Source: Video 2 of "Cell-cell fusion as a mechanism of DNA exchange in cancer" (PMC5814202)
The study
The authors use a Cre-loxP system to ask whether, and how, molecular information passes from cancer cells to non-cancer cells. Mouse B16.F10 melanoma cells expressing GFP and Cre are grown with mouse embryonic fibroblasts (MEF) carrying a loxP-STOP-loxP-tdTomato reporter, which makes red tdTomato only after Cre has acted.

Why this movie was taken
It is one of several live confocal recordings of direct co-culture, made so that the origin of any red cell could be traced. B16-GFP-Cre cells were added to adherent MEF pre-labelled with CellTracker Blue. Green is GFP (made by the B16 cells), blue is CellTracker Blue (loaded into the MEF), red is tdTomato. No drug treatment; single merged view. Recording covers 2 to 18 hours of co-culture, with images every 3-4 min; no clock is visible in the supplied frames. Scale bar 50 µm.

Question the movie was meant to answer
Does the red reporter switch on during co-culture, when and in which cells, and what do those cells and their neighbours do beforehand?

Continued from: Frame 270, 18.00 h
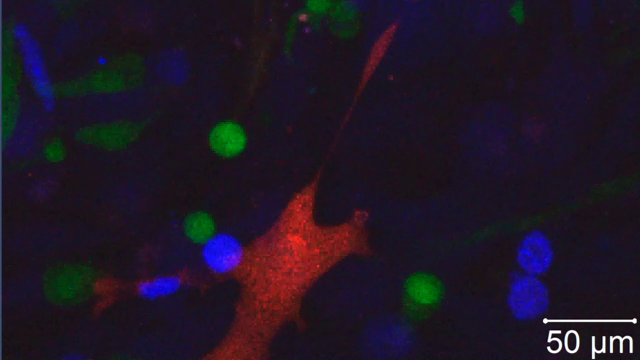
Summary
B16 melanoma cells carry Cre, and the fibroblasts carry a tdTomato gene that works only once Cre has cut out its STOP cassette. tdTomato therefore reports Cre delivery with a delay for excision, synthesis and maturation. Near 2.3 h, a star-shaped melanoma cell lost about two-thirds of its GFP within two imaging intervals, while a flat, CellTracker-labelled fibroblast beside it gained GFP throughout, most simply by fusion. That fibroblast kept both labels while other melanoma cells attached, polarised, retracted and moved. Several dye-bright fibroblasts stayed round or became lobed, probably because they were weakly attached or unhealthy. Weak tdTomato began to rise in the GFP-bearing fibroblast at about 7.6-8 h, filled a recognisable cell by 10.15-11.10 h and later dominated the GFP. From about 13 h this cell contracted between its adhesions and became branched, so part of its later brightening is probably thickening. By 18.00 h its upper arm was a thin tether. One melanoma cell divided near 12.5 h. Other fibroblasts met melanoma cells repeatedly without clear activation.

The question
The movie answers most of it. The reporter is off at 2.00 and 7.00 h, starts at about 7.6-8 h, is plain by 9.43 h and strong at 15.03 and 18.00 h, clearly in one large, spread fibroblast. Beforehand, that cell has CellTracker but no GFP at 2.24 h, then gains GFP by 2.36 h as the adjacent melanoma cell loses it; tdTomato follows 5-6 h later. Neighbours keep their brightness, so a focus change is unlikely. When other melanoma cells vanish, near 6.1, 8.1 and 11.7 h, no neighbour gains GFP. Together this favours fusion as the route, but membrane merger, shared nuclei and Cre are not visible, so a wide cytoplasmic bridge is not excluded. Later melanoma contacts follow activation and cannot explain it.

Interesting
First, content mixing precedes activation in the same cell (2.24-2.36 h, then about 7.6 h). In a sister recording of the same co-culture, a melanoma cell likewise dims as a flat, dye-labelled fibroblast beside it gains GFP within minutes. Melanoma cells also fuse spontaneously with fibroblasts in other cultures (PMC4926360). Confidence is fairly high for cytoplasmic mixing and moderate for full fusion; a membrane label, nuclear counts and genotyping of sorted double-positive cells would test it.

Second, contact alone does not appear sufficient. The corner fibroblast crosses melanoma cells repeatedly, and one round fibroblast touches the reporter cell for hours, yet neither clearly activates. Fusion may be rare, or unhealthy fibroblasts may respond poorly. Confidence is moderate, since few cells are seen and delay may hide late activation. Longer tracking with a viability dye and a Cre-free melanoma control would help.

Third, a second cell may be activating. From about 16.3 h a slender streak above the upper round melanoma cell slowly gains both GFP and red signal. Confidence is low; autofluorescence or a cell entering focus could explain it. The tdTomato beneath the dye-filled strand, by contrast, is joined by a thin line to the reporter cell and is probably its process. Longer imaging and z-stacks would settle both.

